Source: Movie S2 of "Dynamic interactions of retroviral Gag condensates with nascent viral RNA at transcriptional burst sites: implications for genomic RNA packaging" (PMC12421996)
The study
The authors use live-cell confocal imaging of tagged Gag and unspliced viral RNA (USvRNA), the RNA that can be packaged as the viral genome, to study how the two relate in space and time in the nucleus.

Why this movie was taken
It is part of the basic live-cell description. The cell is a QT6 quail fibroblast with a stably integrated, doxycycline-inducible RSV provirus carrying 24 MS2 stem-loops that mark only USvRNA; induced about 22 h. Green: YFP-MS2 coat protein (with nuclear import and export signals), which binds the stem-loops; unbound coat protein also fluoresces. The brightest green nuclear object is taken as the viral transcription site. Red: Gag-SNAPTag labelled with JF549. Blue: probably a far-red nuclear dye (DRAQ5 or NucSpot650; which one is not stated). White: computed overlay of pixels containing both red and green signal. Single panel, one frame per about 1.04 s; printed clock runs from 0:00:45.8 to 0:04:23.3. Scale bar 0.5 µm.

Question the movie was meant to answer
How are the Gag and USvRNA signals positioned relative to each other over time, and when, if at all, do they overlap?

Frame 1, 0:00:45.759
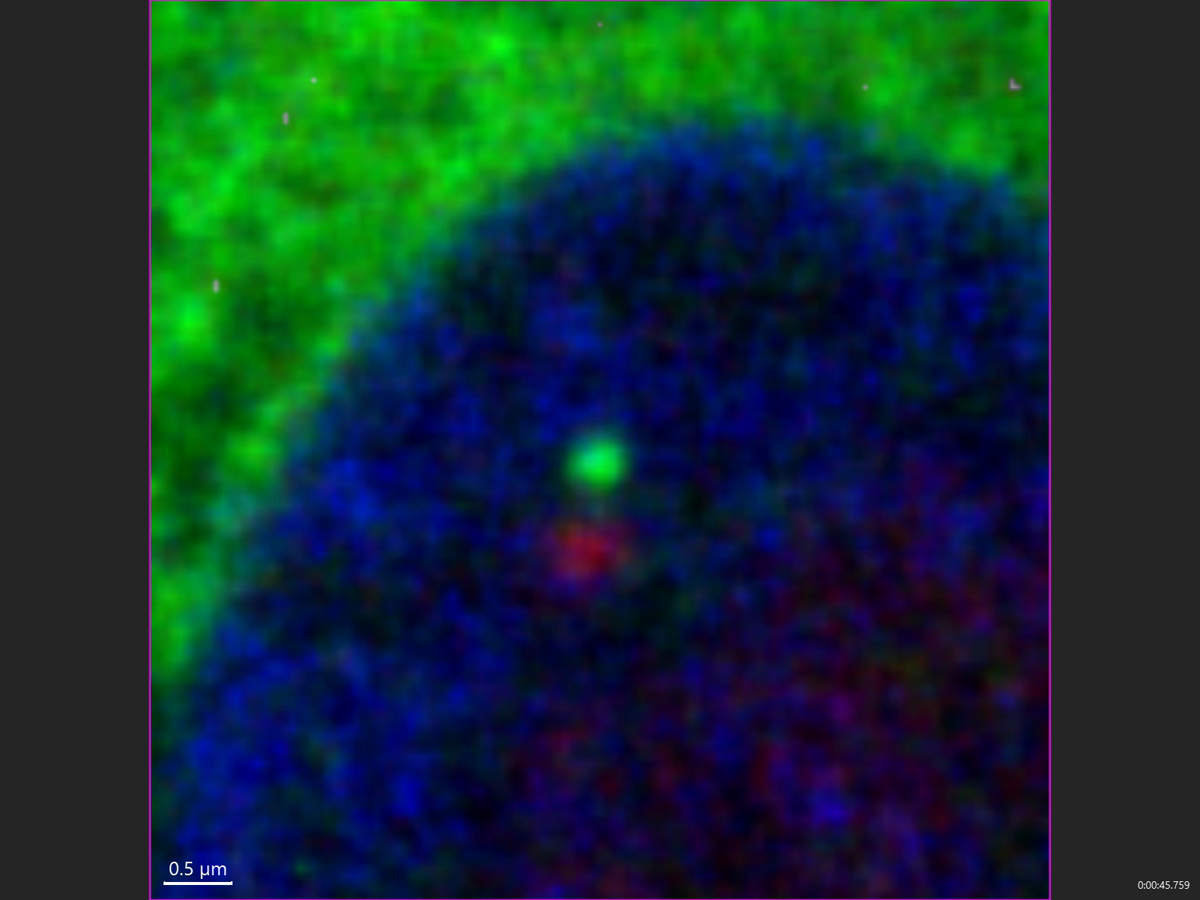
This fibroblast nucleus is transcribing an integrated RSV provirus. RNA polymerase II makes full-length viral RNA; some is spliced, while the unspliced form leaves the nucleus to be translated into Gag and Gag-Pol or packaged as genome. Gag is made in the cytoplasm and assembles virions at the plasma membrane, but earlier work showed that RSV Gag also passes through the nucleus, using import signals in MA and NC and a CRM1-dependent export signal in p10. The movie probes whether nuclear Gag meets USvRNA where it is being made.

At this moment the provirus appears active: coat protein concentrates in one compact focus roughly 2 µm inside the nuclear edge, probably many nascent or retained USvRNAs at the transcription site. Coat protein is otherwise scarce in the nucleus and abundant in the cytoplasm, where free protein and exported RNA cannot be told apart. Gag has formed a dimmer, less compact focus about 0.65 µm away, centre to centre, with fainter Gag spread deeper in the nucleus. The two foci are neighbours but separate, with no overlap pixels between them; the few overlap specks lie in the cytoplasm and may be noise. One frame cannot distinguish chance proximity from a Gag assembly approaching, leaving or tethered near the site.

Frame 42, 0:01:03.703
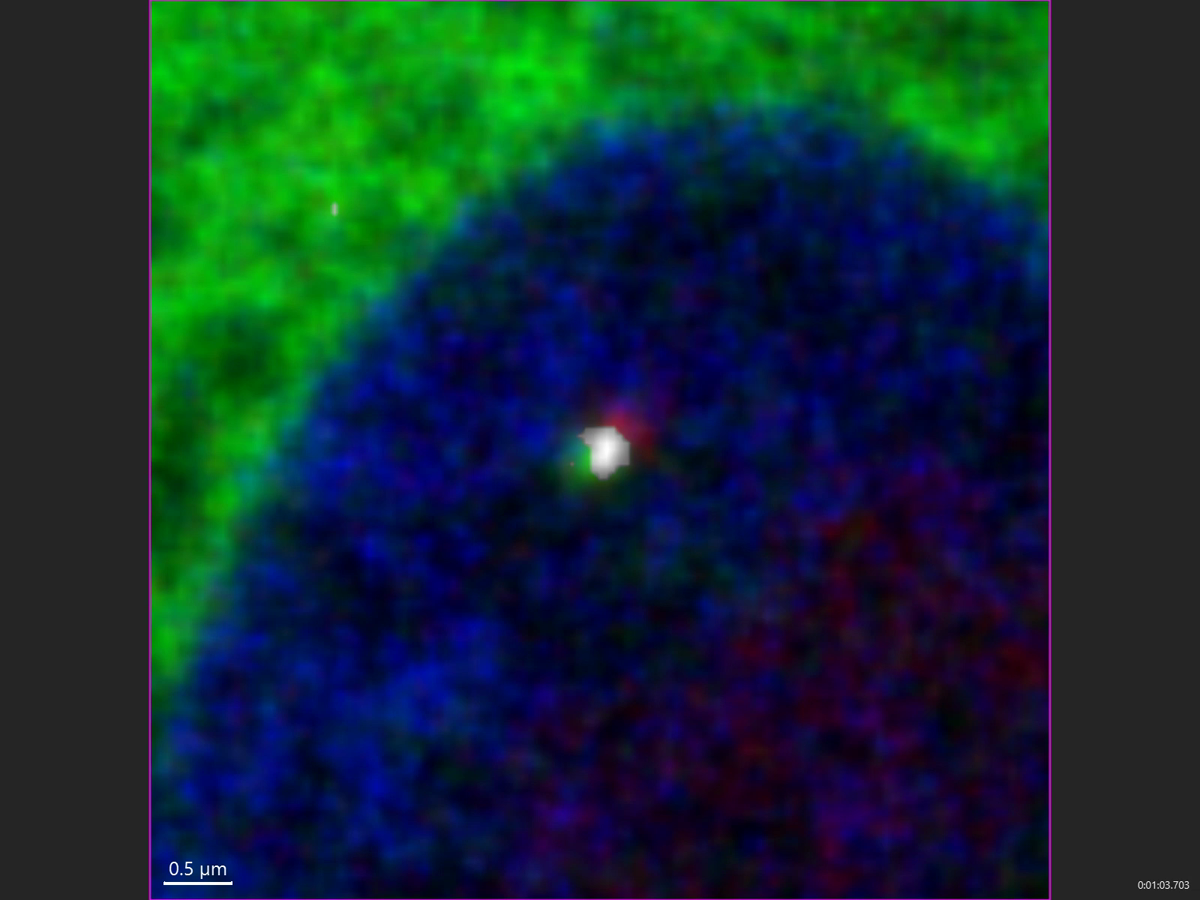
Gag has moved onto the transcription site and then stayed in contact with it, which makes the proximity noted earlier look less like chance. It is probably a return: Movie S1 of this study appears to show the same nucleus, mirrored and from an earlier start, and there Gag lies on the USvRNA for most of the preceding 40 s. Gag held its separate position until about 0:48.8. It touched the USvRNA by 0:49.3, coincided with it by 0:50.1, and by 0:54.5 lay on the opposite side, still touching. It remained there, centres 0.4-0.5 µm apart with overlap only along the shared border, until about 1:00.6, and now overlaps broadly again.

Gag did most of the moving. The USvRNA focus barely shifted relative to the nuclear edge, as expected of RNA held at a chromatin-anchored provirus. A displacement of about 0.65 µm in some 2 s is compatible with diffusion of a Gag assembly, without a motor. Its lingering suggests weak, reversible capture, possibly NC binding nascent USvRNA, or simply confinement in the same interchromatin space. At this resolution, overlap shows proximity, not binding, and Gag could have passed above or below the site.

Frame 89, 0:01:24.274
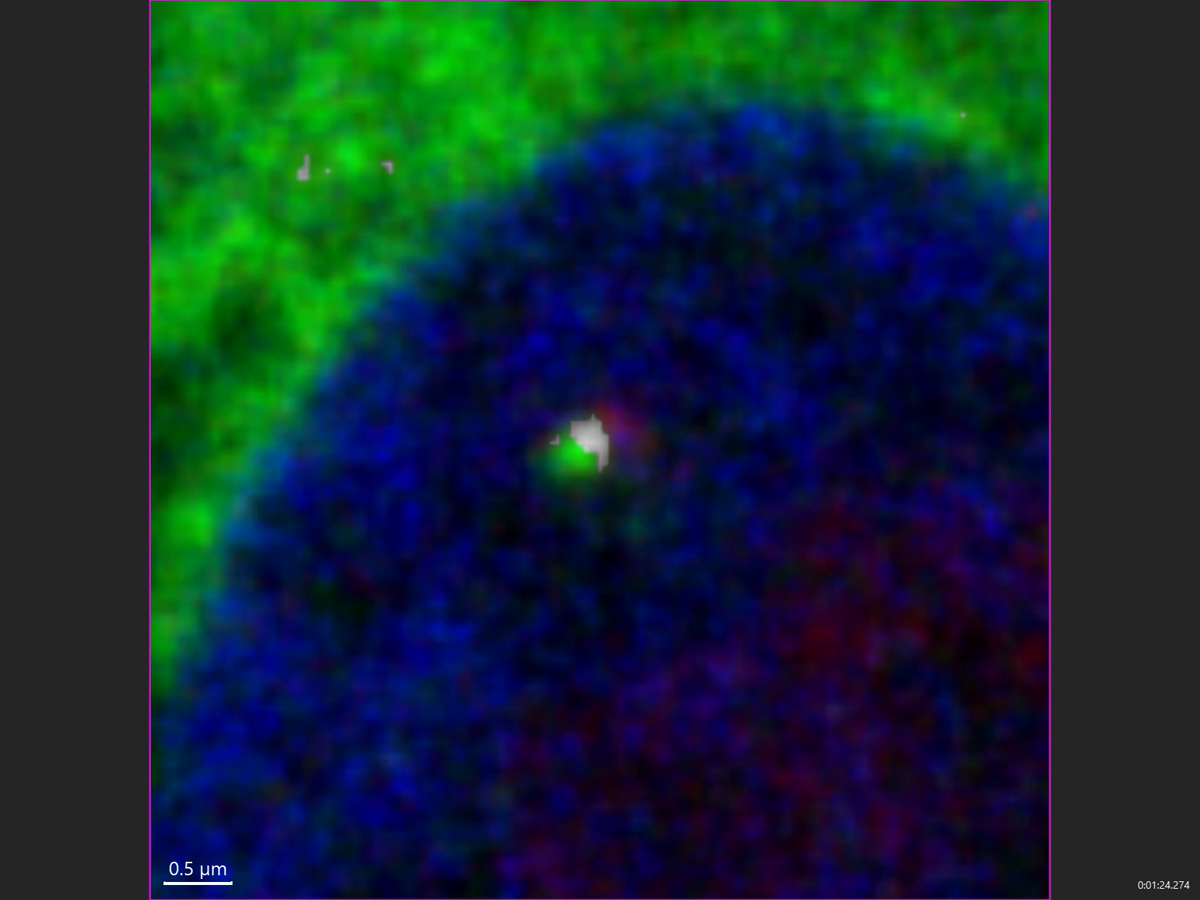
Gag is held at the transcription site rather than just passing it. The two foci overlapped broadly through about 1:20.8, almost completely near 1:07, 1:17 and 1:20.8. Gag kept shifting within that contact, bulging deeper into the nucleus around 1:09-1:10.7. By 1:24.3 it has partly pulled away to the side it occupied at 1:03.7, with centres roughly 0.25-0.3 µm apart and overlap only where they meet.

If Gag's earlier 0.65 µm step in about 2 s reflected free diffusion, it should probably have wandered well over 1 µm in these 20 s. Staying this close favours a loose tether, perhaps Gag's NC domain repeatedly binding and releasing USvRNA, although a chromatin-bounded pocket could also confine it. The renewed offset shows that the two have not merged irreversibly into one body. The USvRNA focus persists near its original position, and no USvRNA visibly leaves with Gag, so the movie has not yet shown a Gag-RNA complex departing.

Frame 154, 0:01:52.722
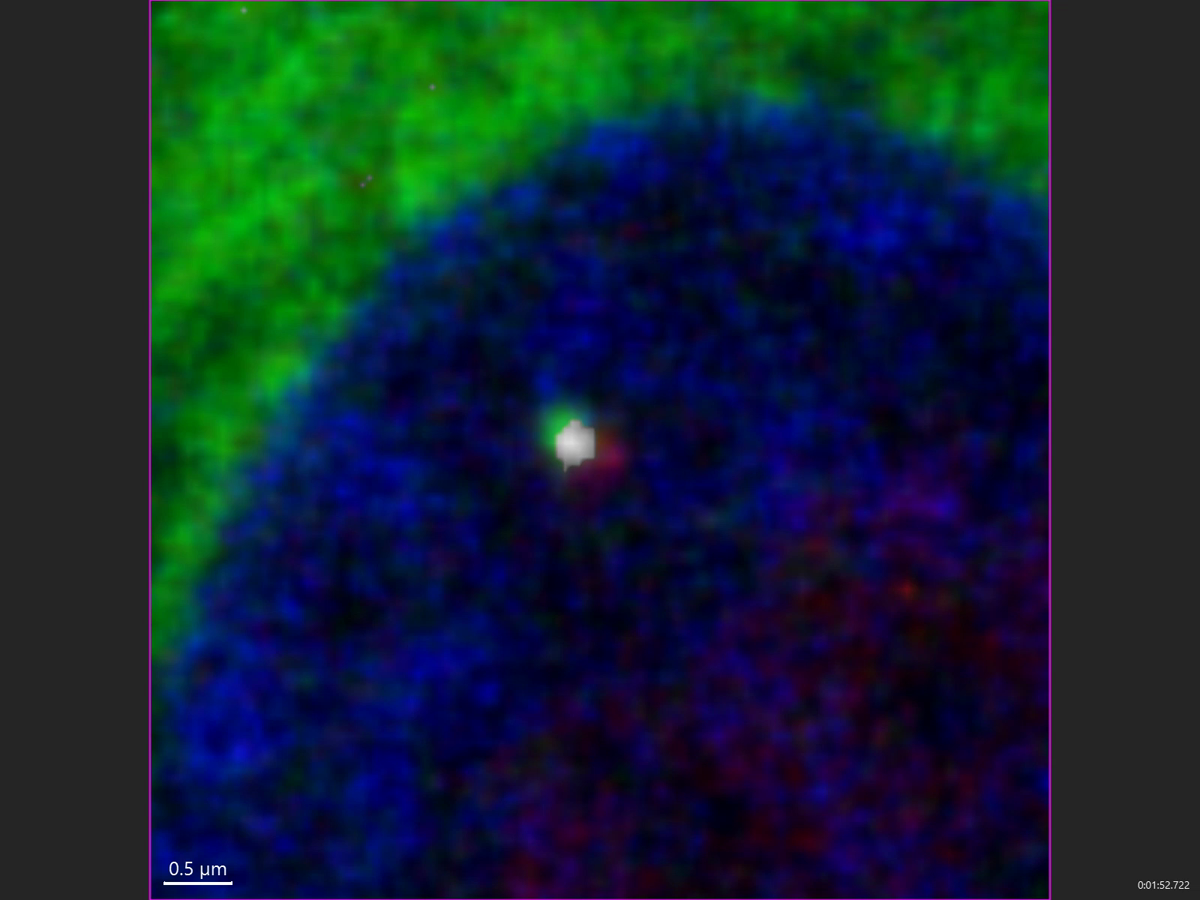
Gag remains captured at the transcription site, and contact has now lasted about a minute since Gag moved onto it near 0:50. The two foci touch or overlap throughout. Gag stayed offset toward the side it held at 1:24 through about 1:34, overlapped the USvRNA almost completely around 1:38-1:43, then emerged by 1:48 on the side facing the nuclear interior, where it remains. Their centres are now only about 0.2-0.3 µm apart.

This swing without separation strengthens the case for a tether over a passing encounter. Probably many weak NC-RNA contacts let Gag shift over a cluster of nascent USvRNAs, though confinement in a shared chromatin pocket still fits. The whole nucleus drifted slightly; relative to its edge the USvRNA focus moved only about 0.1 µm, a size plausible for constrained chromatin motion, so Gag made most of the swing. The focus persists with no visible USvRNA leaving it: the frames show sustained association, but not export of a Gag-RNA complex.

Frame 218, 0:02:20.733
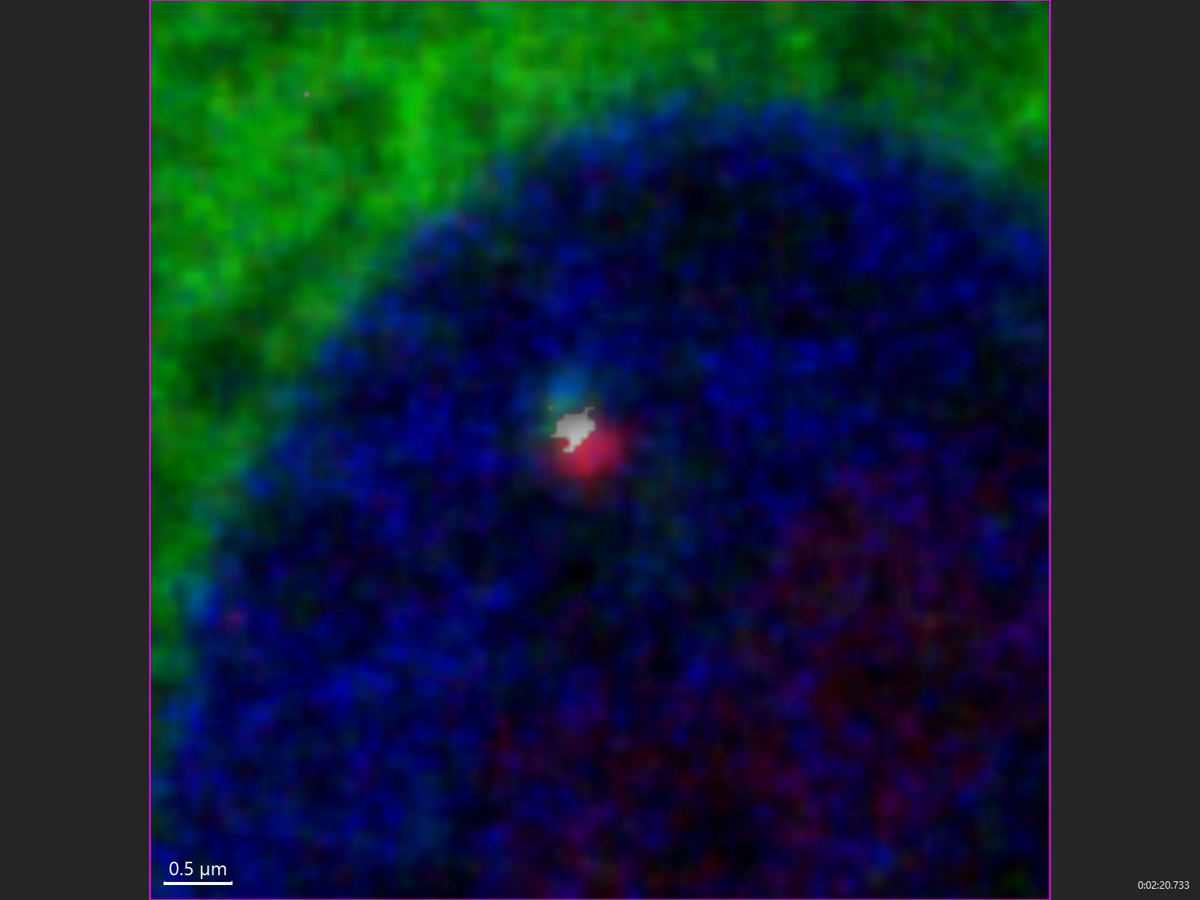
The transcription site keeps its Gag partner, but its USvRNA signal has weakened. Gag overlapped the USvRNA almost completely from about 1:57 to 2:06. The two then drew apart, mainly because the USvRNA focus shifted about 0.2 µm toward the nuclear edge while Gag stayed nearly still, leaving Gag on the side facing the nuclear interior. By 2:20.7 the centres are roughly 0.3 µm apart, with overlap only along the shared border. This is another cycle of the loose association described earlier, now lasting about 90 s, and here the RNA, perhaps with its chromatin, did most of the moving.

The balance between the partners has also changed: from about 2:04 the coat protein focus dims while Gag strengthens, most strongly near 2:19. Coat protein is fading in the cytoplasm too, probably by bleaching, but only by about a tenth since 1:52, too slowly to explain this drop. The site may be losing USvRNA through release, splicing or a pause in initiation, but a small axial shift could equally take the RNA out of focus and bring Gag in. No discrete USvRNA particle is seen leaving with Gag, so dimming alone does not show export.

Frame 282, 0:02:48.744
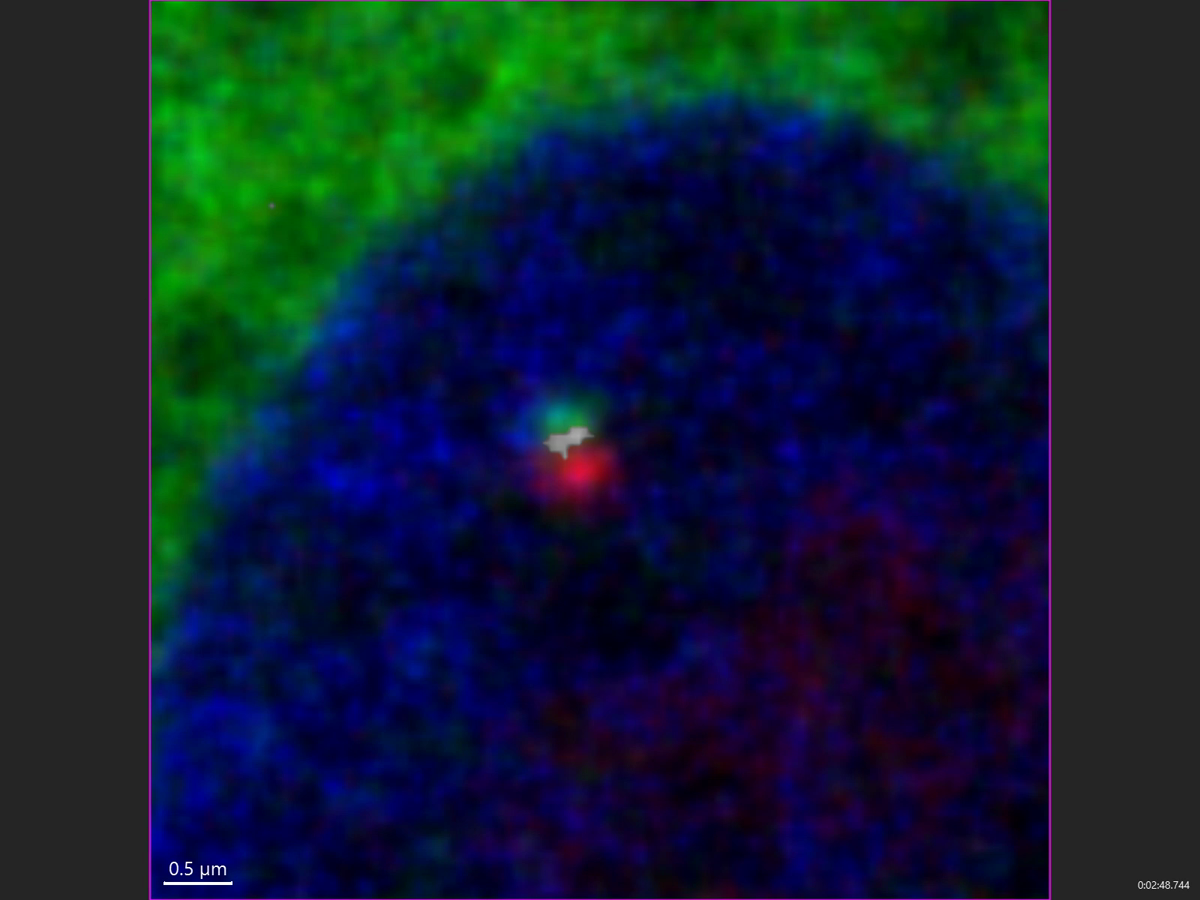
The provirus still holds its USvRNA, so the dimming noted at 2:20 was transient. The coat protein focus was clearer again by 2:25 and stood out well by 2:35. Pol II typically needs minutes to transcribe several kilobases, so recovery within seconds fits the site moving back into focus better than lost RNA being replaced. That weakens the suggestion of release or a pause.

Gag has loosened its contact without leaving. The two overlapped partly at 2:25, then drew further apart as the USvRNA stepped toward the nuclear edge near 2:28 and Gag shifted about 0.1 µm toward the nuclear interior, with centres roughly 0.4-0.5 µm apart and almost no overlap for most of 2:28 to 2:41. By 2:44 the shared border had widened again, and it persists at 2:48, when Gag is strong and USvRNA fainter once more. Unlike its earlier swings, Gag now stays on one side, perhaps held by RNA at the edge of the site or by surrounding chromatin. This near-separation followed by renewed contact supports reversible association. No USvRNA visibly leaves with Gag.

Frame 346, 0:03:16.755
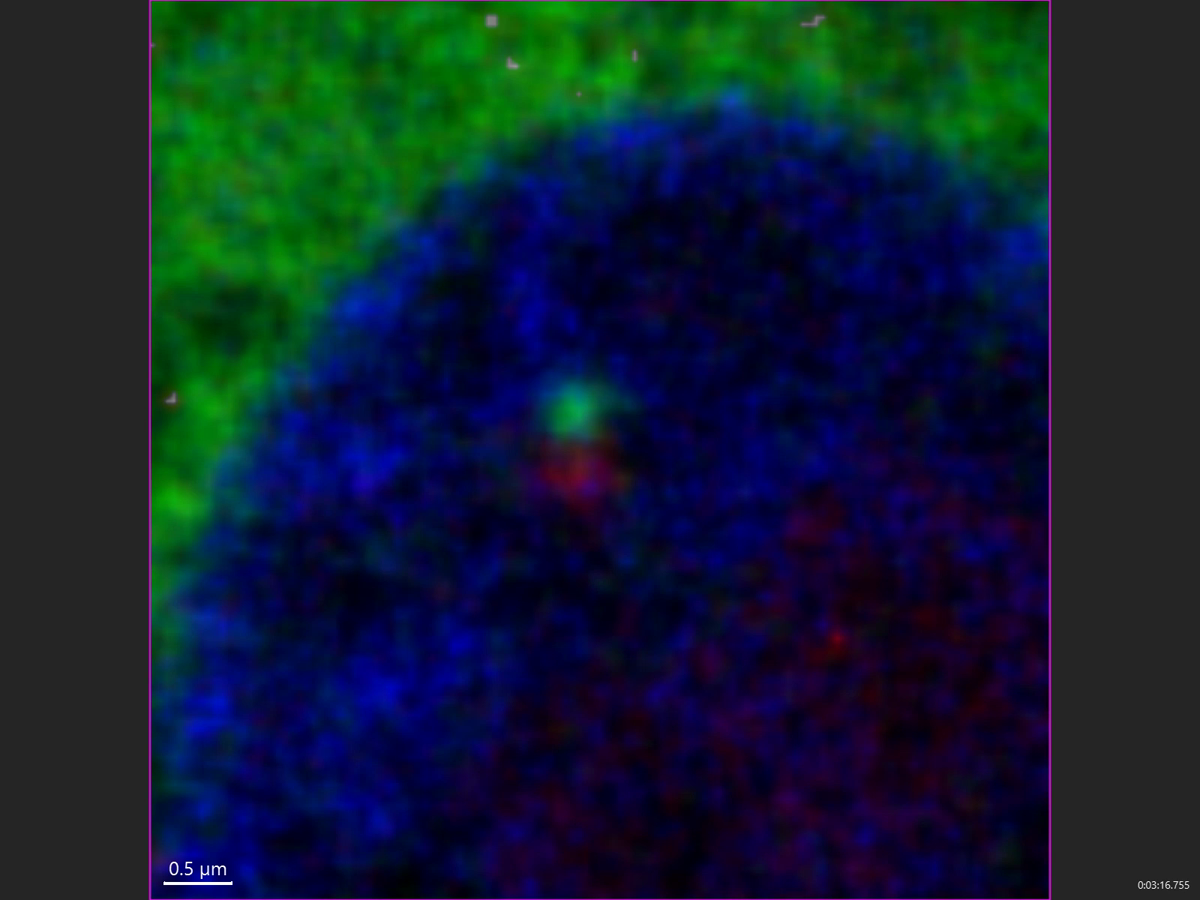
Gag has settled beside the transcription site instead of swinging across it. From 2:48 to 3:16 it stays on the side facing the nuclear interior, while the USvRNA focus slides about 0.15 µm sideways by 2:55; their centres lie 0.35-0.55 µm apart. Either the tether now allows less movement, perhaps because Gag holds RNA at the edge of the site, or surrounding chromatin confines Gag there. Since Gag moved onto the USvRNA near 0:50, the two have stayed neighbours for nearly two and a half minutes.

The overlap along their border narrows by 2:57, widens at 3:02, vanishes around 3:05-3:08, returns slightly at 3:11 and is absent now. It follows the spacing, about 0.35 µm at 3:02, 0.5-0.55 µm near 3:07, below 0.4 µm at 3:11 and about 0.45 µm now, so Gag and USvRNA make small approaches and retreats in the image plane, which need not mean binding and release. At 3:02 and 3:11 Gag is strong and USvRNA weak, while at 3:07 and 3:16 the reverse holds. Such rapid, opposite changes suggest that the two also lie at slightly different depths and drift through focus, supporting that reading of the earlier dimming. USvRNA remains at the site, and none visibly leaves with Gag.

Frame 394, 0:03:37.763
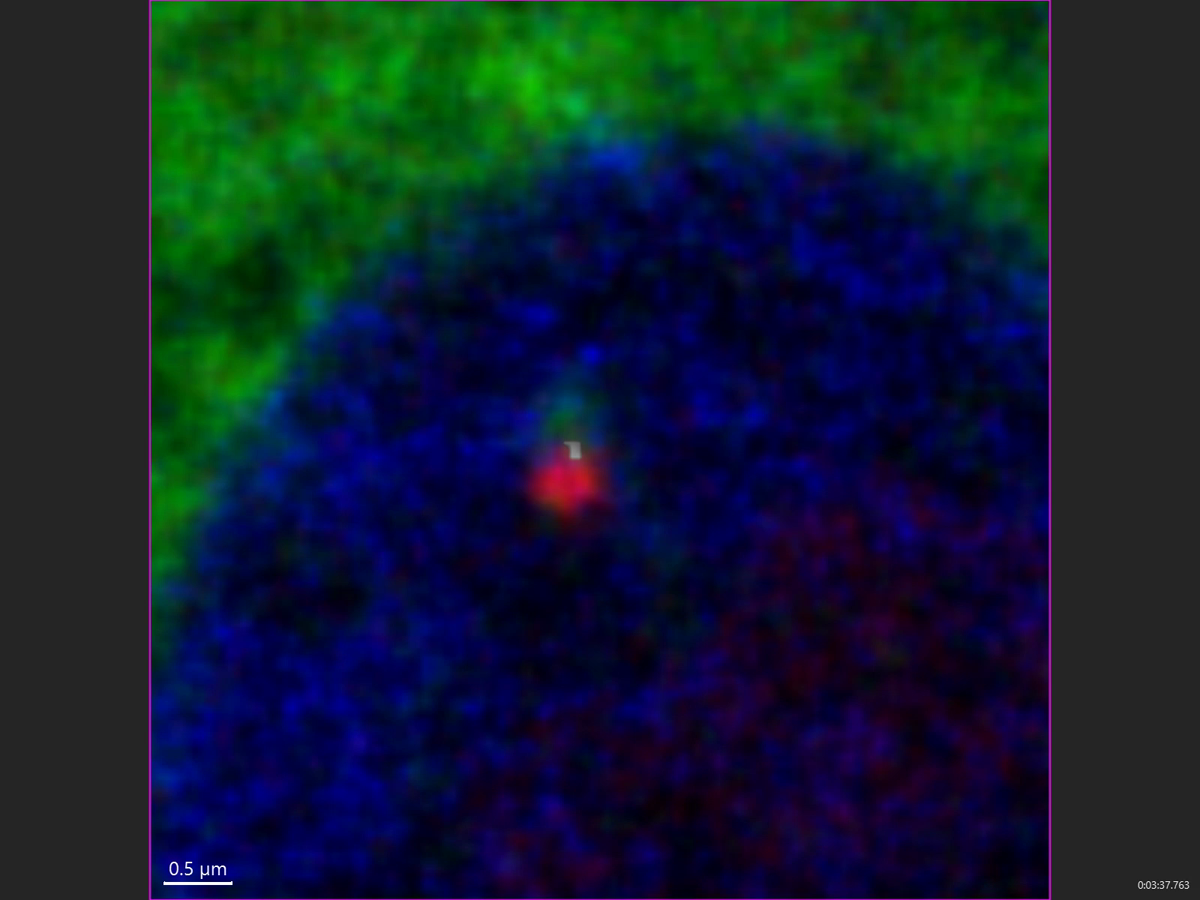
Gag remains parked beside the transcription site, now about 2 min 45 s after it moved onto the USvRNA, and has kept to the side facing the nuclear interior for over a minute. It is closest near 3:20, about 0.35-0.4 µm between centres with a patch of overlap, then sits mostly 0.45-0.6 µm away with almost none, and is at about 0.45 µm now. That is slightly looser than before, yet Gag neither drifts off nor swings back across the USvRNA. A Gag assembly held by RNA extending from the site could behave this way, as could one wedged in a neighbouring chromatin gap.

Gag is compact and strong at 3:23, 3:30 and 3:37 as USvRNA weakens, and more diffuse at 3:16 and 3:27 as USvRNA strengthens. This repeated exchange fits partners at different depths moving through focus, so the faint USvRNA now need not mean that transcription has stopped or RNA has been released. No USvRNA is seen leaving with Gag.

